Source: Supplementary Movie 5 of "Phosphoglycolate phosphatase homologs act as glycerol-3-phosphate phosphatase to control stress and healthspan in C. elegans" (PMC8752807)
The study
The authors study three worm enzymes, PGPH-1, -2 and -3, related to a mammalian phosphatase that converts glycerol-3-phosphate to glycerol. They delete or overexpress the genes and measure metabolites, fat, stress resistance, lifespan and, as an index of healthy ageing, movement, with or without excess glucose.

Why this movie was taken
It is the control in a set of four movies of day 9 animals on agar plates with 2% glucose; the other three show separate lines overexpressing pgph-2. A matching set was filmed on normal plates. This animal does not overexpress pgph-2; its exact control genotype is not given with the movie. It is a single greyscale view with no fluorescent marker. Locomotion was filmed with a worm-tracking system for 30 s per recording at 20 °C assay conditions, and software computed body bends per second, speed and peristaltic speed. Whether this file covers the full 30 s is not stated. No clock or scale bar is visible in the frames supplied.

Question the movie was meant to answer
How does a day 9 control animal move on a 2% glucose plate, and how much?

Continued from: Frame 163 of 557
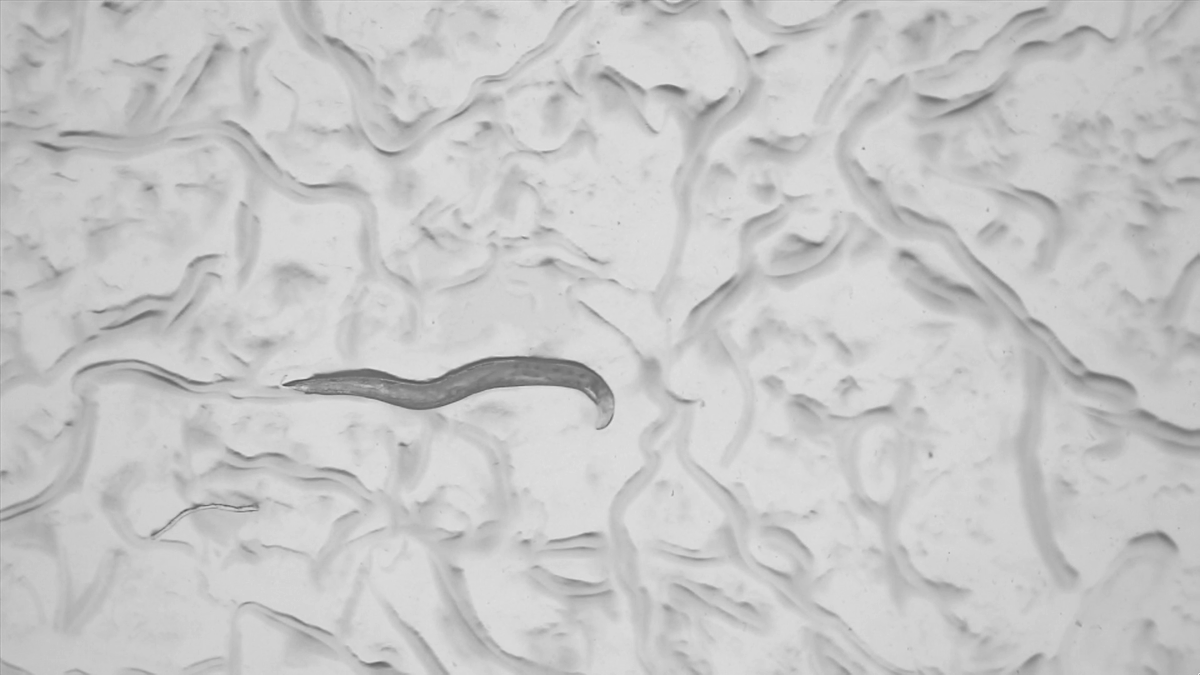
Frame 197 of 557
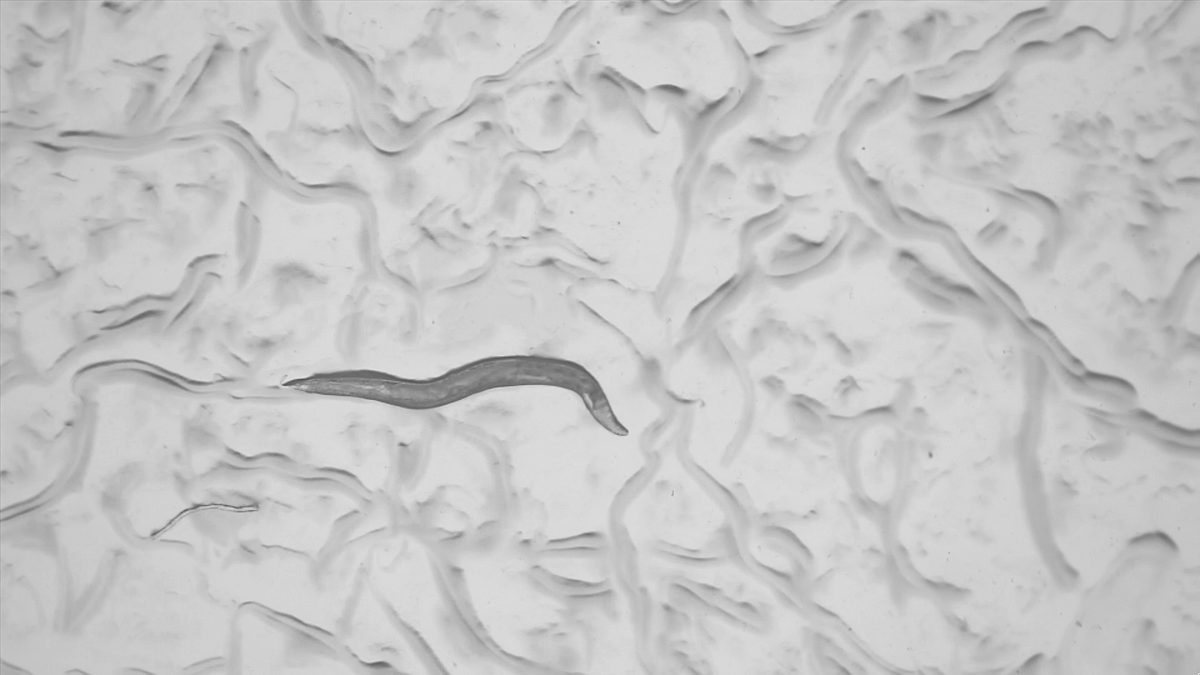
The worm is opening the tip of its head hook while the neck behind keeps bending the other way. The hook first closes further, then its tip uncurls steadily until it points out from the body, ending with a slight bend to the opposite side. At the same time the base of the neck bends more deeply toward the hooked side. Inner-side muscle at the tip probably relaxes while the opposing strip shortens there, and the inner strip of the neck stays contracted. Elastic recoil could open the hook, but it explains the final counter-bend less easily.

Tip and neck are therefore driven in opposite senses, which points to separate control of neighbouring parts of the head. The deepening reaches only the neck: the midbody bend and far end stay put, and the gain in reach comes from unbending, not crawling.

With the end extended, a pale zone about a tenth of the body length meets the darker contents at a sharp crosswise boundary, as expected where pharynx gives way to intestine. Together with the repeated two-way swings, this supports the head reading, although no pharyngeal bulb is resolved.

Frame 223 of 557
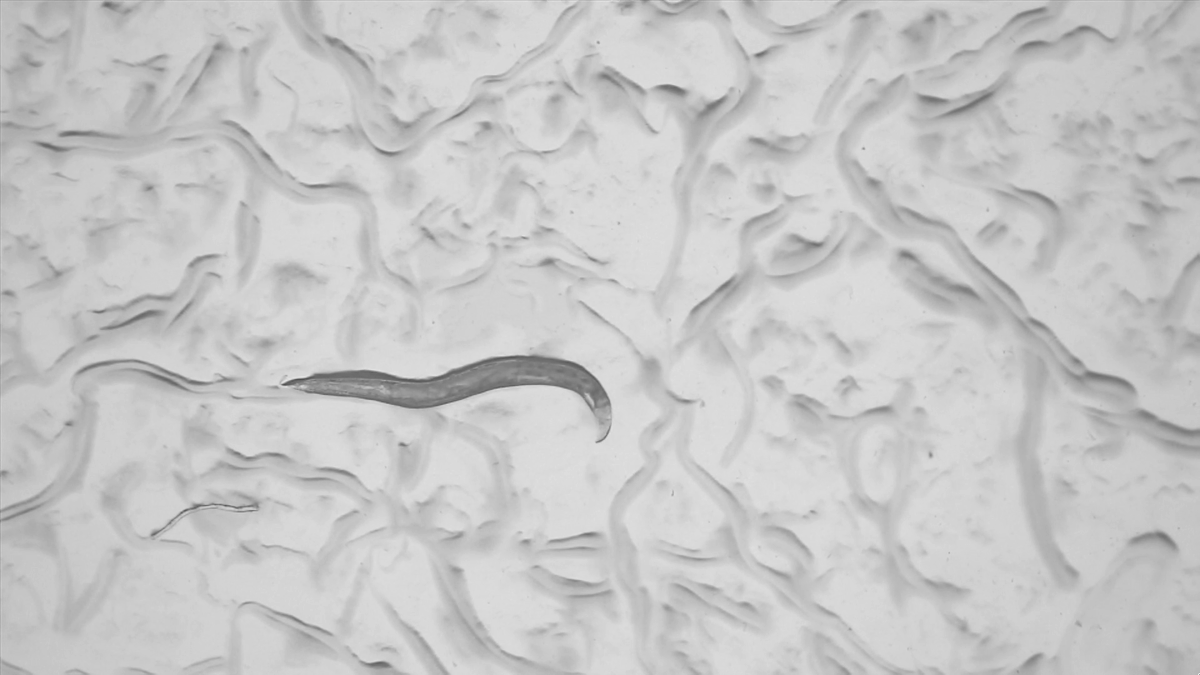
The worm is curling its head tip back into a hook on the side it held before this opening, so the inner muscle strip at the tip has been switched on again. The slight counter-bend disappears first, and the tip keeps curling until it points back under the body. The neck hardly changes: it is already bent to that side and stays so. The movement is smooth and continues through the straight position. Elastic recoil might remove the counter-bend, but the deep curl probably needs active shortening of the strip at the tip and relaxation of its opponent.

Because only the foremost stretch flexes, the tip is being controlled largely apart from the neck, and no head-to-tail sequence runs into the body. The midbody bend and far end stay in place, so the drawn-in reach comes from curling, not backing up. The head circuit and muscle of this old animal can thus repeat large swings, while the trunk is not recruited into crawling. Whether it is pausing or unable to start a wave remains open.

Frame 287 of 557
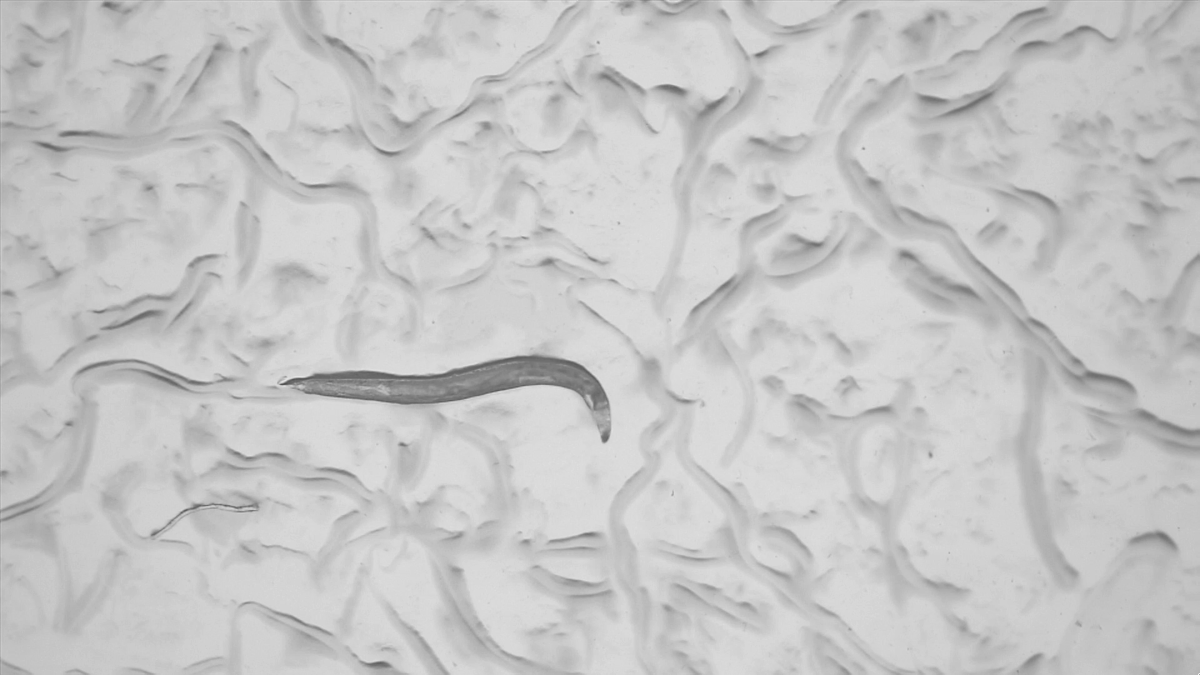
The worm makes another out-and-back swing of its head tip, so muscle control there is still alternating between sides. The hook closes slightly further, then opens quickly until the tip points obliquely away from the body. The neck does not swing out with it but stays bent to the hooked side, a little more deeply. The tip stays near its limit briefly, then flexes back, ending less tightly hooked than before. Relaxation of the inner strip and shortening of the opposing strip at the tip probably drive the opening, followed by the reverse. The tip also darkens during the return; a tilt out of the surface plane or a slight roll could cause this, so it need not be a tissue change.

The trunk now changes slightly: its midbody bend flattens by about a quarter, while the tapered end barely moves. Muscle tone there is probably easing, or weak bending drive is reaching the trunk without forming a wave. The trunk is therefore not quite fixed, but the animal still gains no ground.

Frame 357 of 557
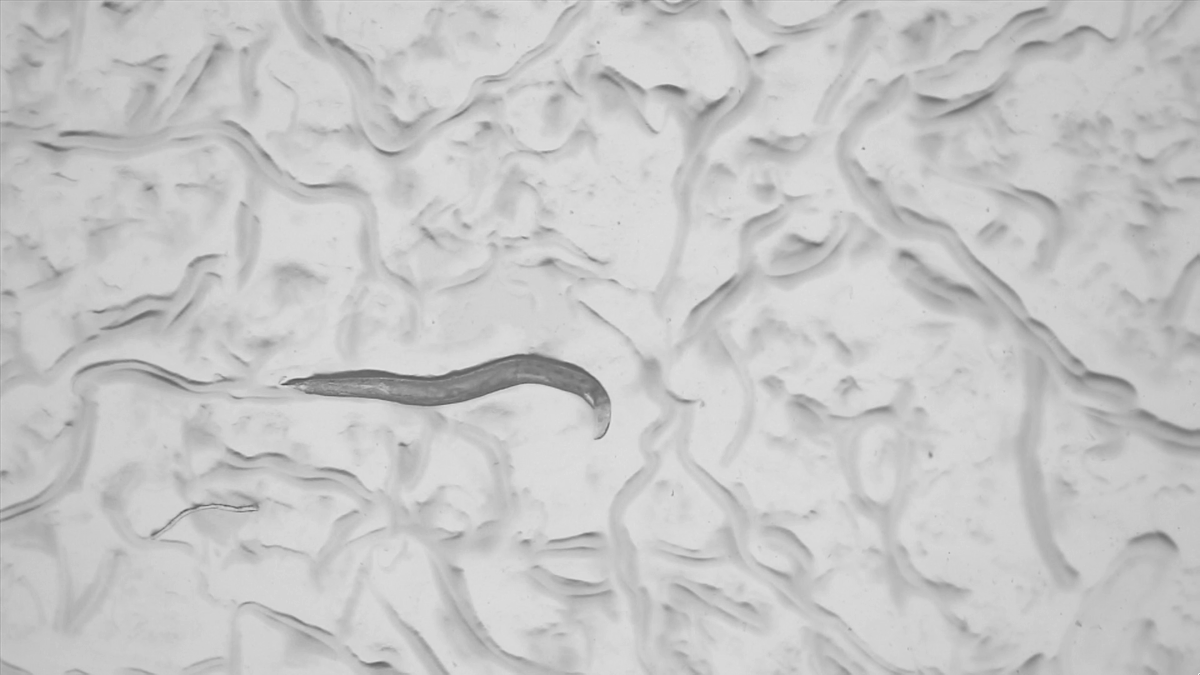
The worm is now bending its trunk as well as its head, so muscle drive reaches the midbody again. The head first extends slightly and curls its tip inward, then mostly holds this hook. Meanwhile the trunk curves deepen gradually, reversing the earlier flattening. The crest behind the neck becomes more distinct and sits slightly nearer the tail, while the neck in front of it straightens into an oblique slope.

Opposite muscle strips are probably shortening in adjacent trunk segments. A small tailward shift of the crest alone would fit the start of a forward-crawling wave, but the neighbouring trough drifts the opposite way, slightly headward, and the gut contents hardly slide. The two bends thus draw together rather than travel together, which fits local strengthening of a standing posture better than a wave. The trunk can therefore still change its bending, which argues against complete failure of its muscle, yet this does not produce net travel.

The dark head tip clears early, supporting a brief tilt or roll rather than a tissue change.

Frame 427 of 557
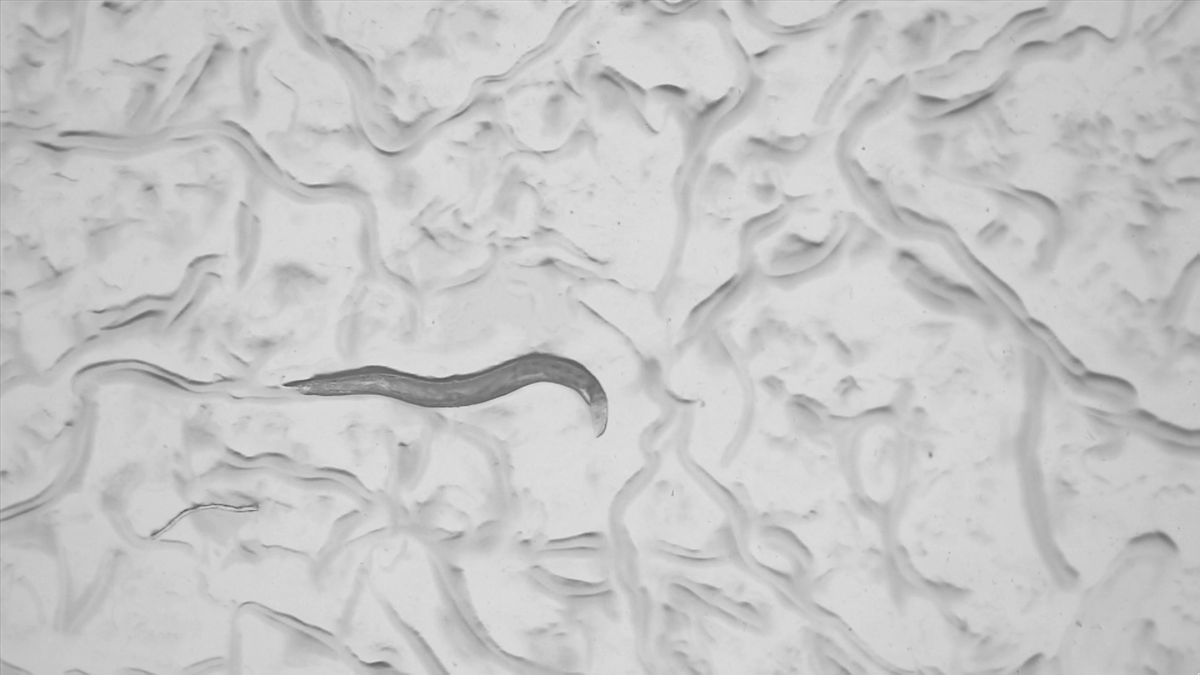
The worm is strengthening its whole trunk posture while its head stays hooked. All three alternating trunk curves deepen slowly, including the shallow one before the tail, so muscle is probably shortening on alternate sides along most of the body. The arch behind the neck also becomes rounder and steeper, while the head tip draws in only slightly.

The crest behind the neck and the trough behind it both drift a little towards the probable head. This is opposite to the tailward shift I noted earlier, and it weakens that hint of a forward-crawling wave. In other worms, tail-to-head waves drive backward crawling, so this could be weak reverse drive. However, the tail tip stays where it was and the body gains no ground, so uneven deepening of a standing posture explains the drift equally well. Neuromuscular drive therefore still reaches the posterior trunk in this old animal, but it does not become propulsion.

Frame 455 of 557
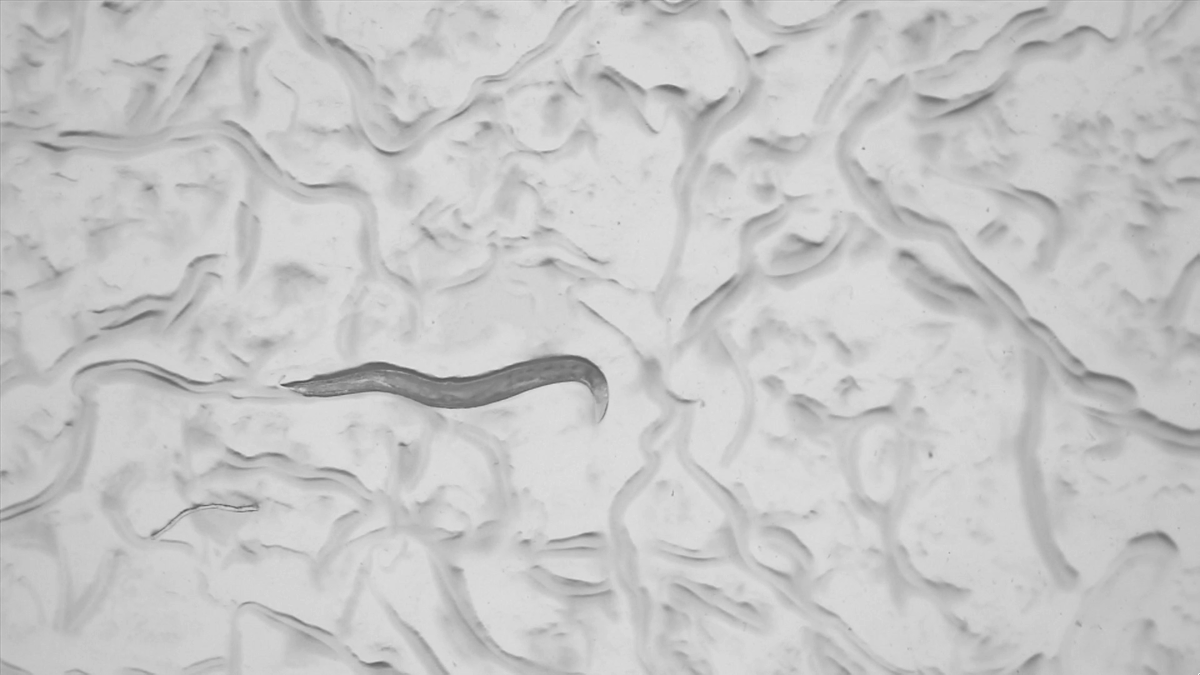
The worm is now passing a weak bending wave along its trunk from tail to head, the direction that drives backward crawling in other worms (PMC5780044). The arch behind the neck moves steadily headward and crowds against the hooked head. The trough behind it follows more slowly, and the small crest nearest the tail shifts least. Because these bends move in the same direction without clearly deepening further, uneven strengthening of a standing posture, which I had thought equally likely, now fits less well. Reverse drive from the command interneurons, acting through the backward motor neurons, is the probable cause, though circuit activity is not visible.

The wave gives a little thrust. The gut contents from tail to neck slide tailward together by a little over 1% of body length, mostly late in the interval, so the whole body is backing up and not just drawing in its head. The bends move headward over the surface at the same time, so much of the wave slips. Low amplitude or weak muscle force could limit grip, so in this old animal wave coordination persists with little propulsion.

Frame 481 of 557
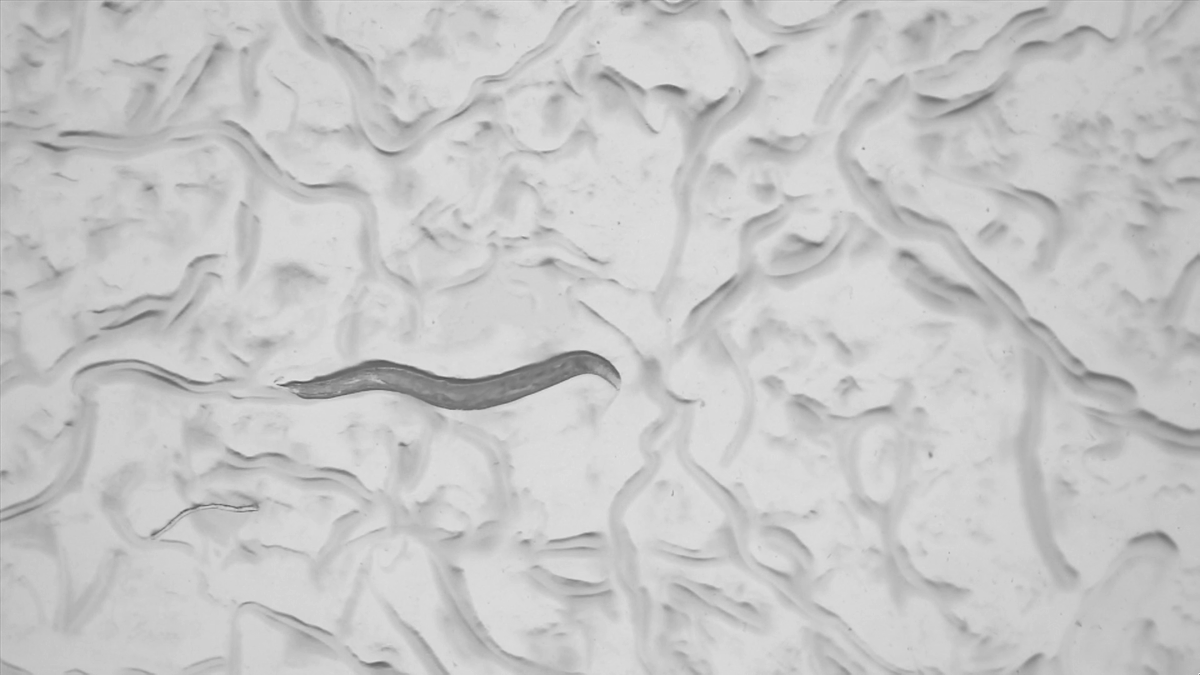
The worm is crawling backward a little as its head hook opens. The gut contents from tail to neck slide tailward together by about 2% of body length, with the tail retreating over its own track, while the bends drift headward along the body. That pairing is what reverse crawling produces, so the tail-to-head wave is now giving some real thrust, though the bends still slip.

The probable head uncurls slowly at first, then faster, until its tip points obliquely outward. The neck straightens first while the tip is still hooked, and the tip follows. The arch behind the neck moves headward and its rear slope lengthens, as the midbody trough deepens slightly. Muscle on the hook's inner side is probably relaxing as the wave runs out through the head. An independent head swing could add to the opening, but the neck-before-tip order favours the wave.

The head's gain in reach comes from unbending, since the body is moving the other way. This old animal can thus still couple trunk and head into a reversal, but a short and weak one.

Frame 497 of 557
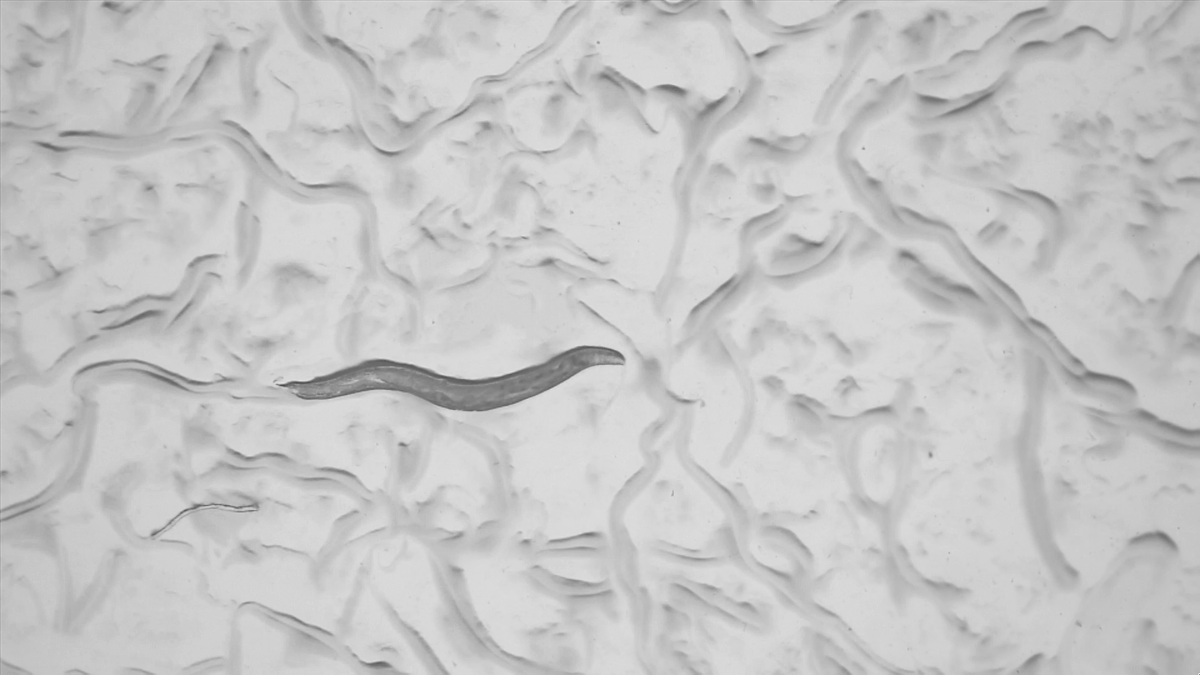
The worm is carrying its head outward as its backward slide dies away. Muscle on the inner side of the old hook is probably still relaxing while the opposing strip shortens. The head rises steadily, without a jerk, from its oblique downward angle until it points almost straight out, and the arch behind the neck flattens at its front. The tip moves mainly sideways, leaving a faint curved trace where it swept the surface, so its small gain in reach comes from unbending rather than crawling.

The midbody trough drifts slightly further headward, while the crest nearest the tail shifts much less. The gut contents slide tailward by no more than about a third of a percent of body length. The remaining bend now lies close to the head tip, so the opening is probably the last part of the tail-to-head wave, although another head swing could contribute. The drive in this old animal still reshapes its body more than it moves it.

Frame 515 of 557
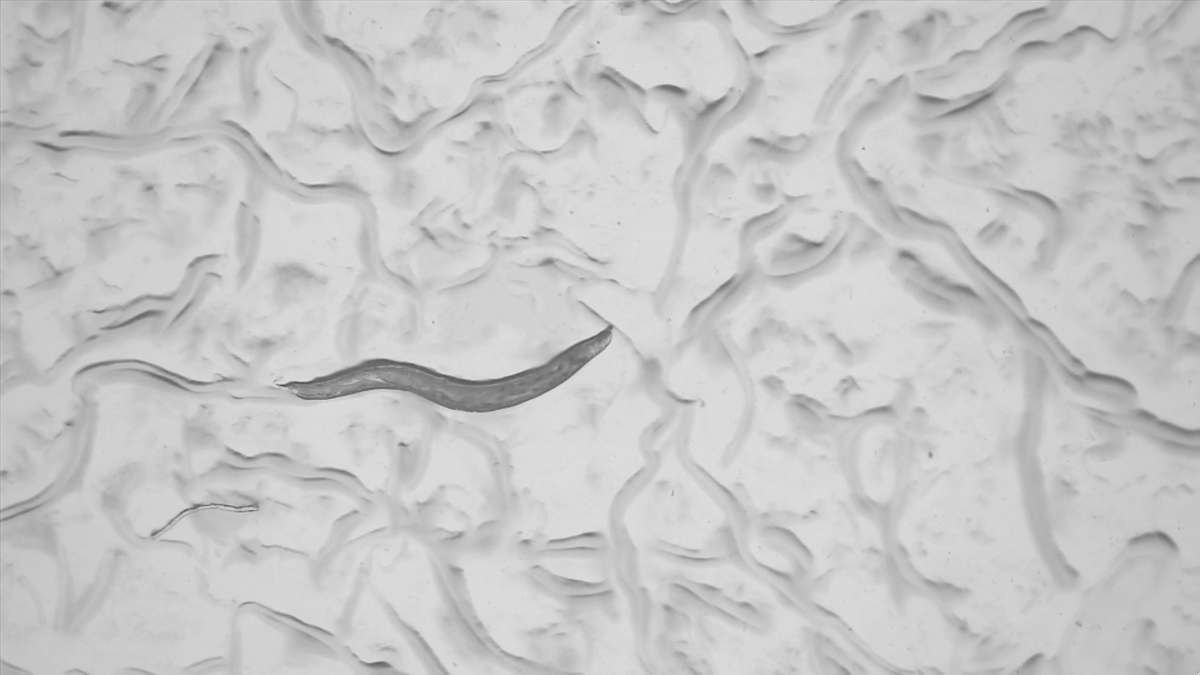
The worm is carrying its head swing through straight and into a slight bend toward the side on which it began curled, so the muscle strip there is probably shortening actively. Relaxation and elastic recoil alone could open the old hook but would not easily bend it past straight. The tip moves steadily, without a pause, until the neck continues the oblique slope of the front trunk and the tip meets the edge of an old groove. The arch behind the neck disappears, and the small loss of reach comes from this bending, not from backing up.

The neck crosses straight before the tip does, and the old bend vanishes at the tip, so the tail-to-head wave has probably left through the head. The trunk no longer slides, the midbody trough hardly shifts, and the crest near the tail and the tail itself stay put, so the reverse drive has ended or become too weak to see. The new bend past straight may be a separate head movement. The tip's darker, narrower look at the groove could come from contact, tilt or a slight roll. Head control still works on both sides in this old animal, while the trunk has settled again without crawling.

